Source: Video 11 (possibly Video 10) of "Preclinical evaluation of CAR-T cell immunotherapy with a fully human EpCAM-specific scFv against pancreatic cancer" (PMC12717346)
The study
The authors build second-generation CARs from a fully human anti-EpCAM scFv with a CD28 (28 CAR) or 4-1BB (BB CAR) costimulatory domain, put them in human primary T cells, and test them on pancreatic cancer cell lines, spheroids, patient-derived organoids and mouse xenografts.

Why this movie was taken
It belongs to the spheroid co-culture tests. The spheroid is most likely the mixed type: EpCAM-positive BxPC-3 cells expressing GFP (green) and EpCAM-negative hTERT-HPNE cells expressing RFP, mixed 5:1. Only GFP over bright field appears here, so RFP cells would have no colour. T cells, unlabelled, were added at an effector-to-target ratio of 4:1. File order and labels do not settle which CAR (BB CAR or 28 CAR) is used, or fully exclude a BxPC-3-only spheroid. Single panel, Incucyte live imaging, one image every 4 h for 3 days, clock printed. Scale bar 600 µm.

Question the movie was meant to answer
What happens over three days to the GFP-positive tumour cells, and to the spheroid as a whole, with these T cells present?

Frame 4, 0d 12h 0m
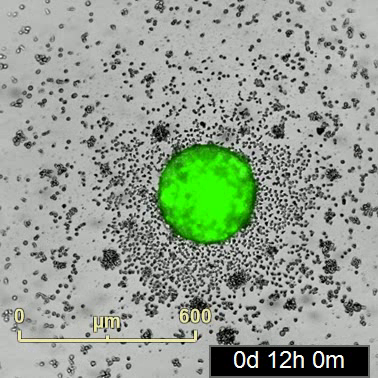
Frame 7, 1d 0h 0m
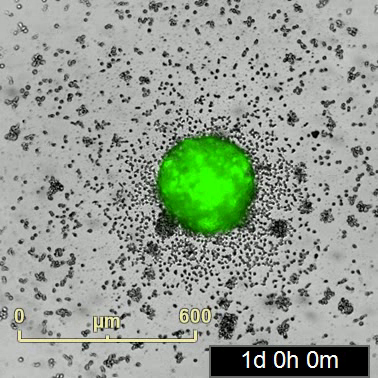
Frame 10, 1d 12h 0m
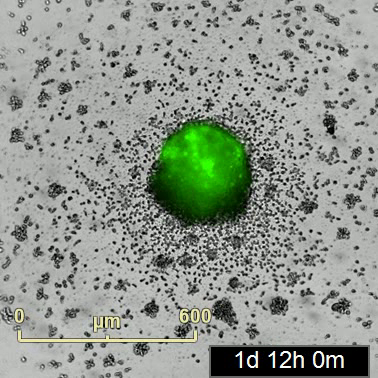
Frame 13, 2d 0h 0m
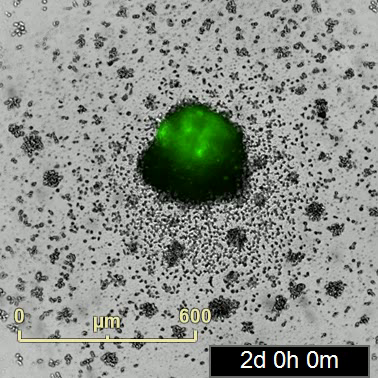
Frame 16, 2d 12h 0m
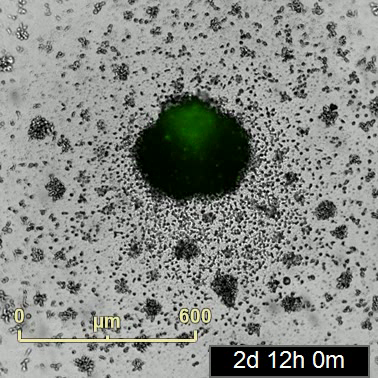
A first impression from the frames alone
The spheroid moves away from the T-cell carpet while clumps gather toward it. Frames: from about 16 h the spheroid shifts steadily away from the carpet and vacates floor that T cells then occupy, while the floor debris barely moves. A long-lived clump on the carpet's outer side drifts the other way, toward the carpet and tumour, over the same period. Inference: if the carpet marks the low point of the well, the spheroid is moving against the direction in which loose aggregates settle. Simple rolling or plate tilt would then explain it poorly. Pushing by T cells packed under one side, or loss of tumour adhesion on the killed side while the living side still pulls, could do it. The notes report that a companion well losing GFP moves the same way and controls move toward the carpet.

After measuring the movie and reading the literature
Attacked tumour ball shifts away from T-cell pile
In two of three filmed wells where engineered T cells killed a tumour ball, the ball shifted about half its own width away from the pile of T cells lying to one side of it, and why it moved was not tested.

Two of three CAR-T movies show a whole tumour spheroid shifting away from an off-centre carpet of T cells as it loses its signal; none of three control movies does. The cause is untested: no killing-blocked cells, floor map or force data exist.

A spheroid in a non-adhesive well should rest near the low point, where T cells also settle. Here they settled to one side, and green signal was lost first on that side.

The displacement is real. After registration on the well floor, with jitter shared by all wells, the main spheroid moved about 180 um between 16 and 56 h. Its leading edge advanced 198 um and its trailing edge receded 143 um. Loss of killed cells alone would not move both. Green signal fell from about 97% to 18% of its start. The path then wobbles.

MOESM9 repeats it. The spheroid first crept toward the carpet, turned at about 12-16 h when green began to fall, and retreated 150-177 um in y. The third killing well, MOESM2, is surrounded by T cells and shows no steady displacement. Two untransduced wells crept the opposite way, although for MOESM8 the approach to the carpet depends on a centre set by eye.

It is not universal. In Fig. 3A, by eye, 3 of 6 single-spheroid CAR wells retreat clearly, 2 weakly or transiently and 1 not, against 0 of 3 untransduced; that contrast alone could be chance (p about 0.24). The 4:1 wells, which have most T cells, retreat least, which counts against a simple push by numbers. Speed correlates poorly with green loss in the same frame, and best with movement one frame earlier, so killing is not shown to drive it.

The clump half is weak. One large clump approaches the carpet at about 60 um per day, in the same image direction as the spheroid; most clumps drift only 2-10 um per day.

Packing of activated T cells under the attacked side is the best guess, at about 30%. Rolling, tumour-side pulling and chance remain open.

Fig. 3A pictures this well, but the paper plots only fluorescence and does not discuss position in the text read. The figure also shows that the movie is very probably video 5, a pure BxPC-3 spheroid with BB CAR at 2:1. The nearest paper opened, PMC7669268, concerns T cells swarming to a tumouroid, not the tumour moving. Six searches found no report of such displacement. Interest is modest: few wells, one donor, and possibly a curiosity of the plate.

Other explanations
The percentages are separate judgements of each rival as main cause and need not sum to 100.
1. Stage or plate shift: excluded at this size. Registration removes a few px, the motion is about 50 px. 2%.
2. Plate tilt or liquid slosh: disfavoured, since UTD spheroids move the other way in y and floor cells barely move. That the wells share a plate is inferred from common jitter. 8%.
3. Apparent motion from loss of killed cells and T-cell accretion: contributes to the GFP centroid shift, but the trailing edge vacates 143 um and the leading outline and GFP edges both advance. As sole cause 10%.
4. Rolling: undecided as the mode of movement. The green cap stays on the leading side, and a bright speck in MOESM9 stays at 32-48 degrees over frames 9-16, but expected rotation is only about 20 degrees and in depth, so this cannot exclude it. 15%.
5. Living side pulls as the killed side loses adhesion: untested; low-attachment plastic makes it weak. 10%.
6. Chance with few wells, one donor: 3 of 6 clear CAR wells, p about 0.24. 30%.

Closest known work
Nearest opened: PMC7669268 (passages found by keyword). CTLs attacking a tumouroid recruit distant CTLs through CCL3/CCL4. Same: T cells gathering at an attacked tumour mass. Different: collagen-embedded, and the passages track T cells, not displacement of the tumour. Left as new: position of a free spheroid changing away from an off-centre T-cell carpet.
PMC12520373 (opened by keyword only; NK killing of spheroids, live imaging): same kind of assay; no match for displac, moved, drift, tilt, aggregat or centre of the well.
Abstract openings only: PMC11322607 (T-cell recruitment wave to embedded tumoroids); PMC8481357 and PMC13014229 (microbial moving bodies and cargo transport, physical analogy); PMC7192581 (spheroid contractile forces in collagen).

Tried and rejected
Automatic carpet centroid: biased by clumps and by masking the spheroid, so not used for final numbers; it agrees on retreat in main and MOESM9 and approach in MOESM11, but shows almost no change in MOESM8. Scale in a check: wrong bar detected, corrected in checks. Lag analysis: weak at lag 0, best with movement first, too noisy to order cause and effect. Speck test for rolling: undecided, and speck detection degrades after frame 16. Clump tracking: links nearest neighbours and can swap crowded clumps. Segmentation of MOESM1 and MOESM2 includes dense T cells and is less reliable. Registration was not tested with an imposed known shift; its check is the jitter shared by all wells. Movie folders already on disk that I had not opened through the tool were not used. Six literature searches only, so absence from print is a limited statement.

